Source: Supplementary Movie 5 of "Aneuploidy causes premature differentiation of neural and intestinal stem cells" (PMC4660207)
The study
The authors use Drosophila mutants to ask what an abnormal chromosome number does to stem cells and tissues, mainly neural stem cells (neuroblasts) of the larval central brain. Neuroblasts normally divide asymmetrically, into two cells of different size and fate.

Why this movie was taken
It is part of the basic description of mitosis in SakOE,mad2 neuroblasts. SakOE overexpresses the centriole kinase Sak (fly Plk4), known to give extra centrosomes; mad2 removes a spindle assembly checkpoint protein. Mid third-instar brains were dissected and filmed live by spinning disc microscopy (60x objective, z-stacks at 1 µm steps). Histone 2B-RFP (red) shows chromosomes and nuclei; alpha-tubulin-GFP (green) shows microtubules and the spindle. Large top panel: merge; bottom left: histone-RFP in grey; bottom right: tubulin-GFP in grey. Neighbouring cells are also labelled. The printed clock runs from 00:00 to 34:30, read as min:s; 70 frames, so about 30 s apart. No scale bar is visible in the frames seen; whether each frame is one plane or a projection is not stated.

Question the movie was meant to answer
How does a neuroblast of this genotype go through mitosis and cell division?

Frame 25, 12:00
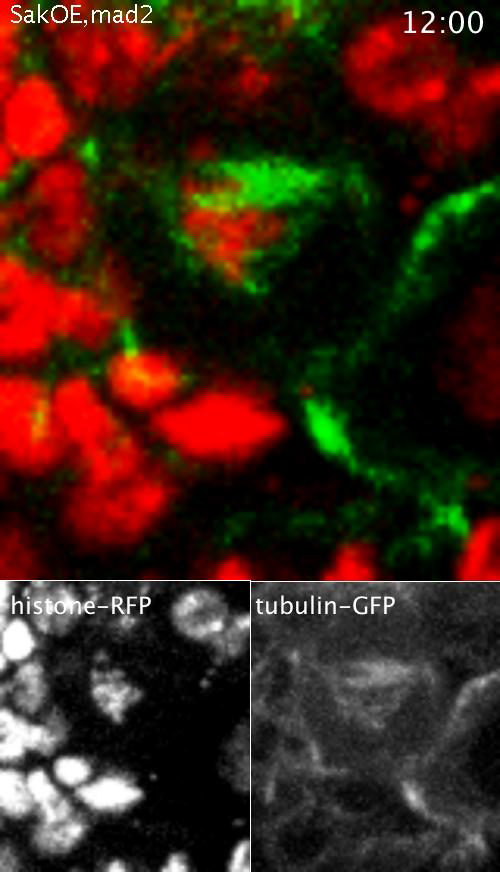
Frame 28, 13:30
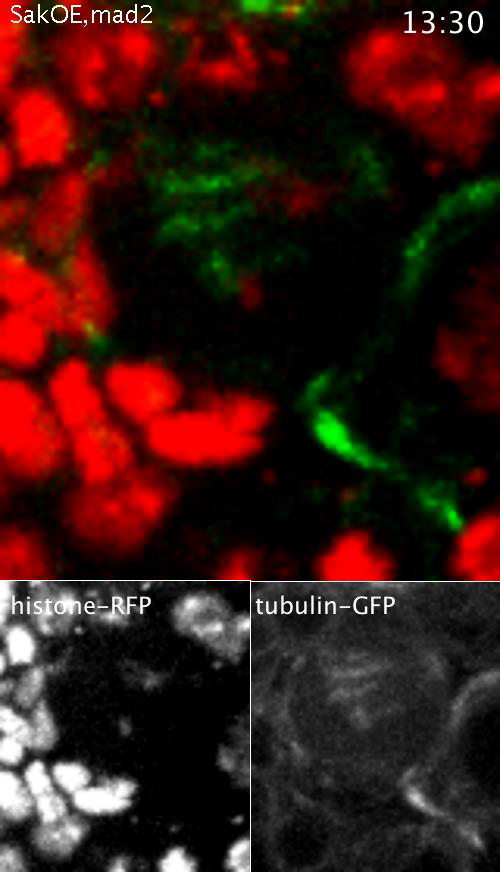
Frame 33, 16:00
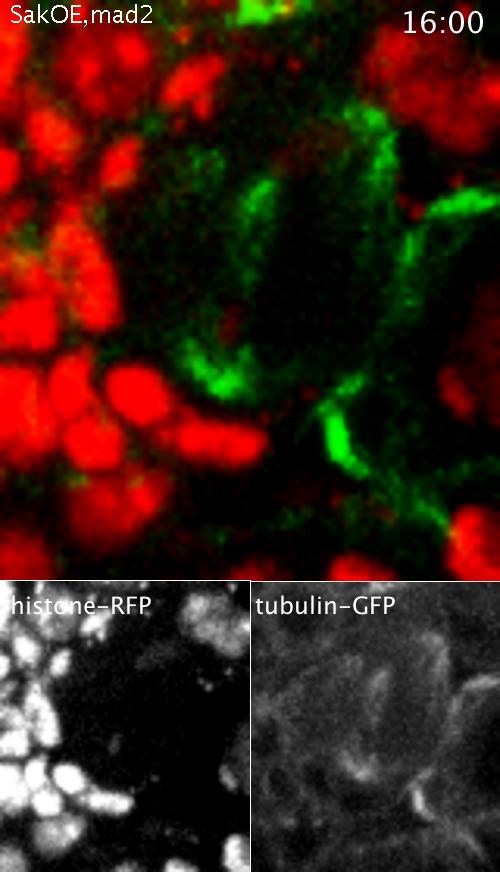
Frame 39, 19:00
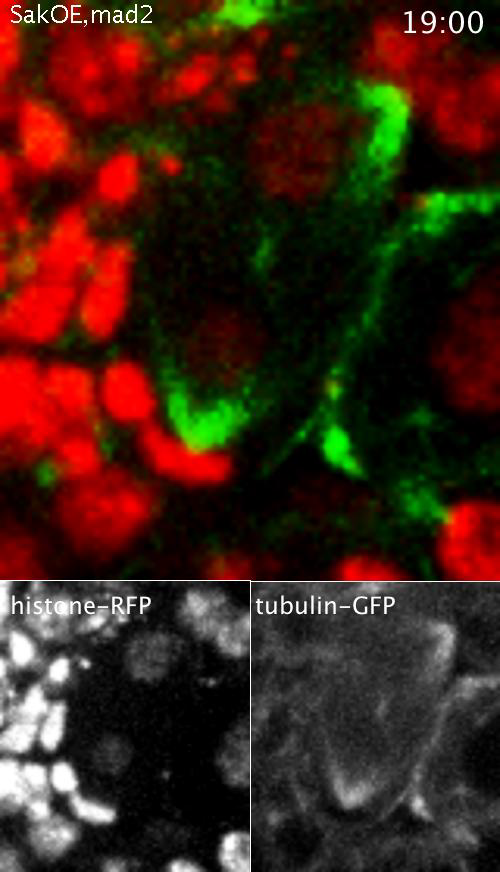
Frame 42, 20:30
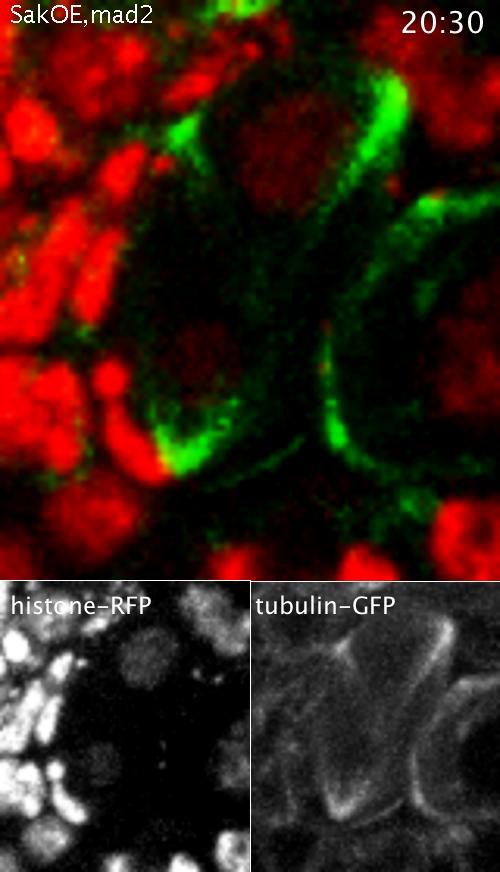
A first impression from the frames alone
Chromatin seems to go missing at anaphase: the two traced sets look too faint to account for the bright mass, and most fibres lie on a side with no traced set. Histone is bright and compact until 12:00, looks like several pieces at 12:30, and is very faint at 13:30-14:30, when only two sets can be followed. The trailing fibres lie mainly toward the upper small cells, where no set is traced. A tubulin centre becomes clear on that side at 20:30. Together these fit a third chromosome group outside the imaged depth. The overall image also darkens around 13:30, and spreading chromatin lowers peak brightness, so this is an inference and not a count.

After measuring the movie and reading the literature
Fly stem cell may split chromosomes three ways
In one fly neural stem cell that the authors describe as dividing in two directions but failing to split, most spindle fibres lie beside, not between, the two visible chromosome groups, which hints at a third group out of view, though no third group or nucleus can be identified in the movie.

First, the limits. The test that would decide this, a search of the original z-stack for a third chromosome group, cannot be run. The positive control for the fibre measurement was weak: in a visibly tripolar cell (movie 3) with one group ignored, the offset is 0.16-0.44, overlapping bipolar cells at 0.03-0.26. This is one cell, and a third nucleus is identified in none of its 70 frames.

The neuroblast, with extra centrosomes and no Mad2 checkpoint, enters anaphase at about 12:30. The first reader saw its chromosomes almost vanish and its trailing fibres lie where no chromosome group is traced. Both observations hold, but they differ in value.

The fading is not a count. Summed histone falls from 244-269k in the compact mass to 28k in the two traced groups at 14:30-15:00, while two reference regions dim 9% and 15% after 13:00. Yet the same two groups recover to 160k by 19:00 and 196k by 28:30, so most of the lost light was theirs, out of focus. A wild-type cell also loses sight of one group after anaphase.

The fibre geometry is stronger. At frames 27-30 fibres lie 1.11, 1.08, 1.03 and 0.81 half-separations to the left of the line between the groups; nine of nine bipolar frames from four movies stay at 0.26 or less at this threshold. Both groups also lie right of the earlier mass without tissue drift, fibres extend left to an empty end, and three or more tubulin foci were present earlier. A faint left fragment appears in one frame only.

Movie 3, same genotype, shows the proposed course in view: three groups, one pinched into a small cell, two left in one large cell that rounds up. I infer the same here at about 50%.

Against it: the offset falls to 0.40 at 15:00, the last tubulin focus sits near the midpoint of the two nuclei, the plane shifts, and the authors, who had the stack, call this cell bipolar. A two-way division in a tilted slice remains about 35% likely. The bright upper-left patch was present before anaphase and behaves like a neighbour.

Fig. 1f shows this cell as dividing 'in a bipolar way' with a cytokinesis defect, with no still between 12:00 and 15:00. The paper already counts 27% multipolar divisions and 7% multipolar cytokinesis failure. Only the label of this example is in doubt.

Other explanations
1. Bipolar anaphase of two sets in a tilted or shifting slice, as the authors label it. FOR: sets fade and recover together; last tubulin focus near their midpoint and offset shrinking; two nuclei only. AGAINST: only 0.02-0.08 of fibre signal lies near the line between the sets at frames 27-29; fibres run leftward to an end with no set. About 0.35.
2. Left fibres belong to an extra pole or to lagging chromosomes with no full set of their own. FOR: extra foci, one-frame left fragment. Not excluded. About 0.12.
3. Display, bleaching or saturation only. AGAINST: references fall 9-15%, the sets 77%; does not touch fibre geometry. About 0.03.
4. Third set is the bright upper-left patch. AGAINST: it is present before anaphase (45-57 at frames 18-24) and grows to small-cell brightness like a neighbour entering the plane. Rejected.

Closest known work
Nearest: PMC4660207 (source; passages and Fig. 1 opened). Same genotype, with tripolar division (Movie 3) and cytokinesis failure in multipolar cells already counted. Left as new: only a doubt about how this one example cell is classified.
PMC2289843 (passages opened): human HEK293 time-lapse where tripolar or tetrapolar configurations give a number of nuclei that does not match the starting poles. Same: multipolar anaphase, unequal sharing. Differs: human line, no out-of-view set.
PMC4660220 (opened by keyword; visible hits only in references): checkpoint loss in sas-4 and aurA neuroblasts; no matching passage found.
PMC2719800 and PMC6721694 (search abstracts only): spindle pole coalescence in colorectal cancer cells; heat-induced multipolar divisions in human cells.

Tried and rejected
Brightness balance as proof of a missing set: rejected; the same two sets recover to 160-196k, the mass is near saturation and the floor is clipped. WT mass balance: mass about 74-79k, well-traced nucleus 34k rising to 76k, so it changes with focus and growth too; no usable standard. Upper-left patch as third nucleus: rejected. Tissue drift: 2 px or less, rejected. Third nucleus at 33:30-34:30: plane changes and several nuclei enter; cannot be assigned. First fibre measure, fixed circle: replaced by a band scaled to set separation, whose tripolar control was weak. Movies 3 and 4 look sharper and deeper than movie 5, perhaps projections, so controls are not matched in imaging depth.

